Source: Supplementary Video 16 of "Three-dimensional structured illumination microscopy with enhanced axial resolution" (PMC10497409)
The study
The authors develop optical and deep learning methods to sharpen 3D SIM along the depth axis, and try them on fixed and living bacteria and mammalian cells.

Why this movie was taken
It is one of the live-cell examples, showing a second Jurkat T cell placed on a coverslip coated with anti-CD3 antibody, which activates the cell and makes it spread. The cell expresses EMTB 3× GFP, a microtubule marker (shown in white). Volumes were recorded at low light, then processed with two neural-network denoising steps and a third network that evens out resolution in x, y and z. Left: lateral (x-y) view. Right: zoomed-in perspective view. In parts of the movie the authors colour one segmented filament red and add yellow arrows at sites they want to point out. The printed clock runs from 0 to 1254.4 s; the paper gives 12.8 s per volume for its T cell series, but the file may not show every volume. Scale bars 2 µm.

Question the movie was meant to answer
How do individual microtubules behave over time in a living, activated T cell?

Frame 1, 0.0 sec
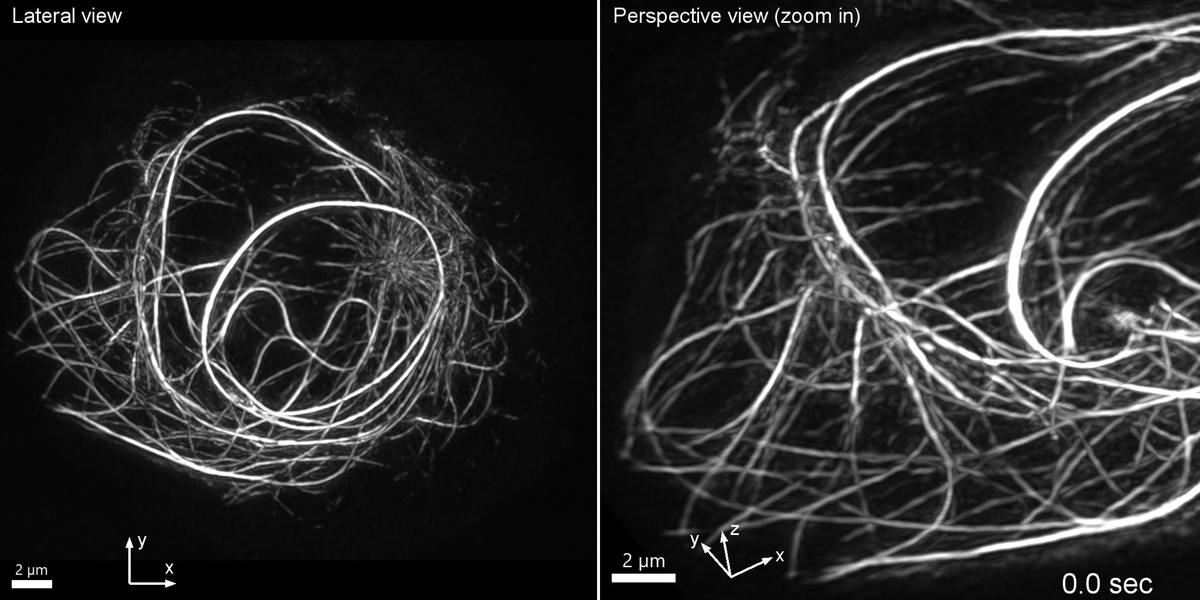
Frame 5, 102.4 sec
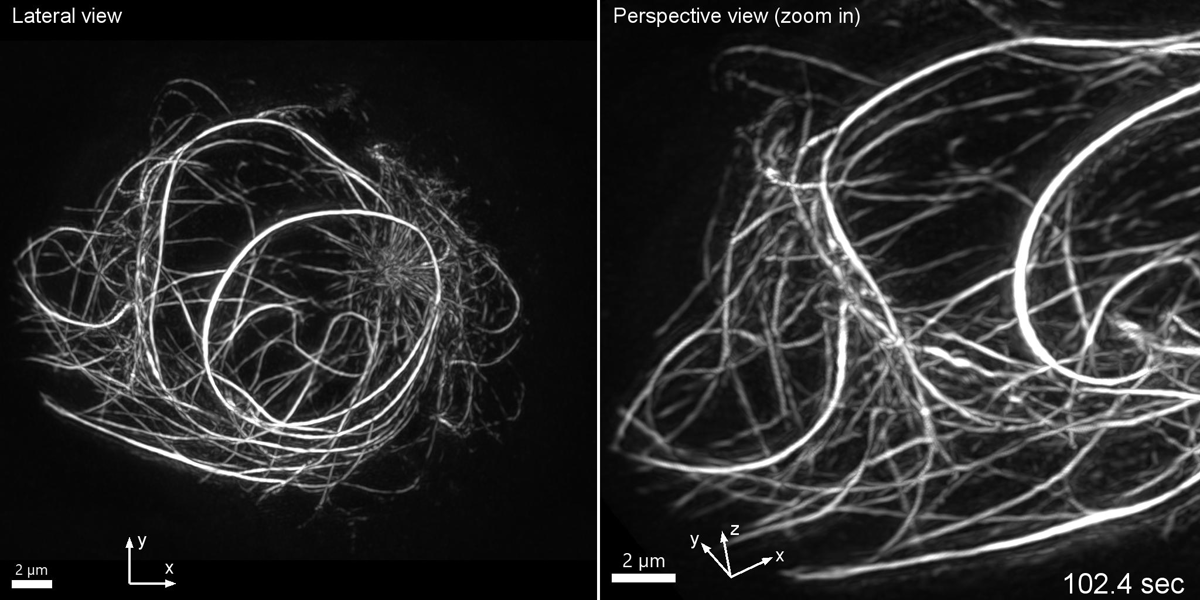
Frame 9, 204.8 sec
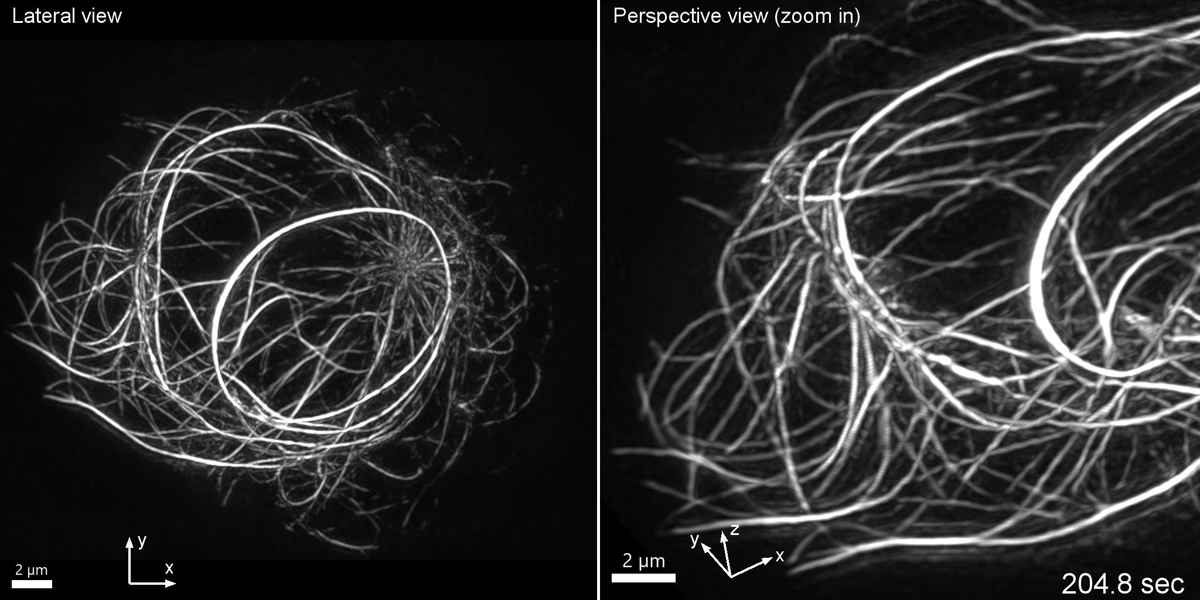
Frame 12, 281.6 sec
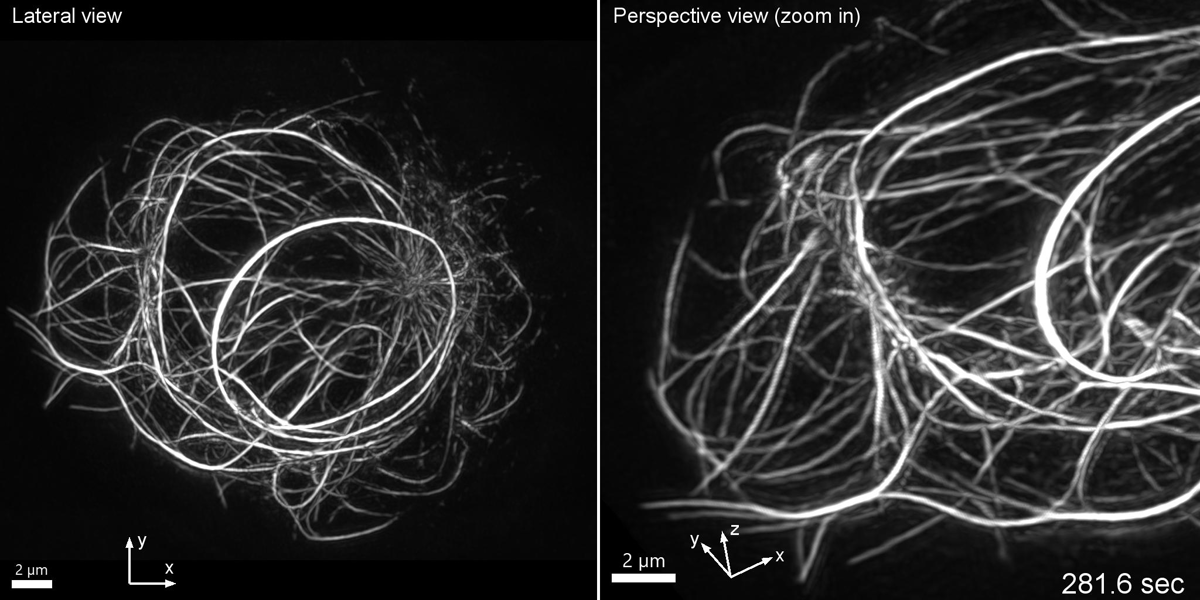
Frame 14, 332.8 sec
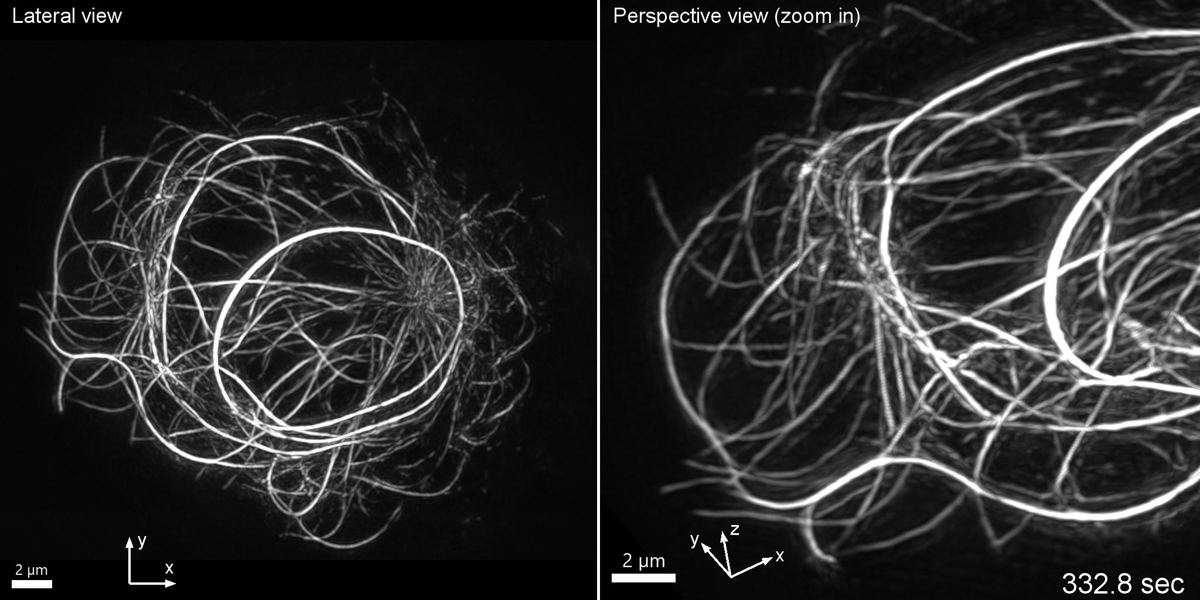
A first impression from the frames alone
A second convergence site of filaments and short kinked pieces, separate from the aster and not carried by the loop. Seen: in the first frames (0-205 s) many filaments converge on a bright node here. A band of short, bright, kinked pieces lies at the same place. When the loop bends inward (about 460-486 s) it peels away, while the band stays behind and still has filaments attached. From about 819 to 998 s a compact bright spot there has several filaments fanning from it, and the tracked filament's inner end lies nearby. Inference: the band is anchored to something other than the loop. It could be a non-centrosomal organising site (Golgi-linked or CAMSAP-stabilised minus ends), a place where severing makes short pieces, or a crossing point squeezed between nucleus and cortex. EMTB gives no polarity, so convergence alone does not show nucleation.

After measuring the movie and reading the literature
Tangled microtubule crossing beside the T cell nucleus
In one T cell a long-lasting knot of bent microtubules lies beside the probable nuclear region, far from the main organising centre; it stays put for about seven minutes while a neighbouring loop bends away, but nothing in the movie shows that microtubules start there, and a crossing and buckling zone is the likelier reading.

In an activated T cell most microtubules radiate from one aster. The first reader noticed a second meeting point on the far side of one cell, beside a thick loop, and suggested it is anchored independently of the loop, perhaps as a non-centrosomal organising site.

What decides that cannot be run here: there is no plus-end or minus-end marker, no regrowth, no raw data and no deeper volume. My attempt to trace filaments through the band also failed.

The structure is real as an image feature of this one cell. A band of short, bright, bent pieces can be followed across the movie, which holds 50 distinct volumes. The reader is right that the loop leaves it behind: from 410 to 845 s the band moves 0.15 µm and the loop 1.3 µm in the clearest rows. Over the whole movie, however, both travel about 3 µm, and in rows 305-325 the heavy inner loop moves as little as the band during the split. That fits filaments lodged against the nuclear region as well as a specific anchor.

Convergence is mixed. In the lateral view, with an index that recognises a synthetic star and the aster, the band scores close to the aster through 998 s. Unmarked points score higher in 3 of 4 windows; at 460-717 s only the aster does. In the perspective view the bright spot is never in the top 5% of similarly bright points (0 of 17 volumes), and the band ranks 60-90% of windows in 5 of 17 volumes and 10-36% in 12. The aster is not in that view, so this negative lacks its own control. Segments are shorter than outside in 5 of 6 frames, but exceptional in only 2.

The volume is about 4 µm deep, and axial views of the other cell show filaments cut at its top. Approximate triangulation puts the red filament's inner end near that cut and the spot within about 0.6 µm of it. So the "end" beside the spot is probably a truncation; this is inference from an imperfect glyph.

The dense band is absent from the only other T cell, though one star-like crossing appears there, at a marked buckling point. The paper shows the knot unlabelled in Supplementary Fig. 20. Non-centrosomal nucleation in T cells is known from regrowth (PMC5837996), and buckling into loops is common in Jurkat cells on anti-CD3 (PMC7817182).

A crossing and buckling zone is likeliest (about 65%), independent anchoring next (about 12%), an organising site about 8%. End-binding comets and a deeper volume would settle it.

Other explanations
1. Anchoring to cortex or nucleus without nucleation (about 12%; overlaps with a zone lodged against the nucleus). For: 0.15 against 1.3 µm of movement at 410-845 s. Against: it later moves with the network (160 to 191 px, 845-1254 s), and the heavy inner loop shifts as little as the band in rows 305-325 over 410-845 s.

2. Non-centrosomal organising site (about 8%). For: persistence; lateral convergence close to the aster's; T cells have such sites after regrowth (PMC5837996). Against: 0 of 17 volumes in the top 5% in perspective, other points score higher, likely closeness to the volume top. Polarity untested.

3. Reconstruction artefact at a refractive-index step, or network error (about 10% as main cause). For: the supplement reports doubling and ringing of microtubules at the nuclear boundary in fixed U2OS cells (caption); only processed data here. Against: the band changes smoothly over many volumes.

4. Severing zone (about 5%). For: shorter median segment in 5 of 6 frames. Against: only 2 of 6 frames in the shortest 10% of windows, and crowding alone shortens segments between junctions. Cutting events were not systematically searched for, and 25.6 s sampling could miss them.

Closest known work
Nearest: PMC5837996 (opened in part). Human T cells, 3D-SIM of regrowth, typically 3-5 nucleation sites, centrosomal and non-centrosomal, dependent on CG-NAP. Same: sites away from the centrosome in T cells. Differs: regrowth after depolymerisation, resting or LFA-1-stimulated; here only steady-state crossing in one live anti-CD3 cell. Left as new: one persistent distal tangle followed for 21 min, with no evidence of nucleation.

PMC7817182 (opened in part): Jurkat cells on anti-CD3; 40.9% of control microtubules reaching the periphery buckle and form loops; filaments can embrace the nucleus. Same: cell type, stimulus, buckling. Differs: no distal tangle in the passages read.

PMC7900162 (opened in part): review; leukocytes nucleate mainly at centrosomes, T cells being an exception; microtubules touching the cortex buckle, curl inward and slide. Same: the ordinary explanation. Differs: no such tangle in the passages read.

PMC9239687 (not opened, abstract only): CAMSAP2 nucleation centre; a candidate mechanism only.

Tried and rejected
First convergence maps failed the aster control and were dropped; the repaired index passed on a synthetic star and the aster. A time-averaged sector-balanced version printed nothing and was replaced by a convolution version without sector balancing. Path tracing through the band was inconclusive to unfavourable (5 of 8 paths left it; the other 3 had 10th-percentile ridge strength 0.44-0.53 against 0.56-0.67 for random paths). Segment length does not settle severing (only 9 and 13 comparison windows in frames 85 and 117). Tracking failed in rows 225-245 by merging ridges. The left-edge measure was noisy. Depth from the glyph is approximate: singular values 62 and 50 where they should be equal, residuals 1.5-1.9 µm for a loop landmark. Mean lateral intensity falls about 9%, perspective more (55 to 31). The convergence index was not run on the other cell.

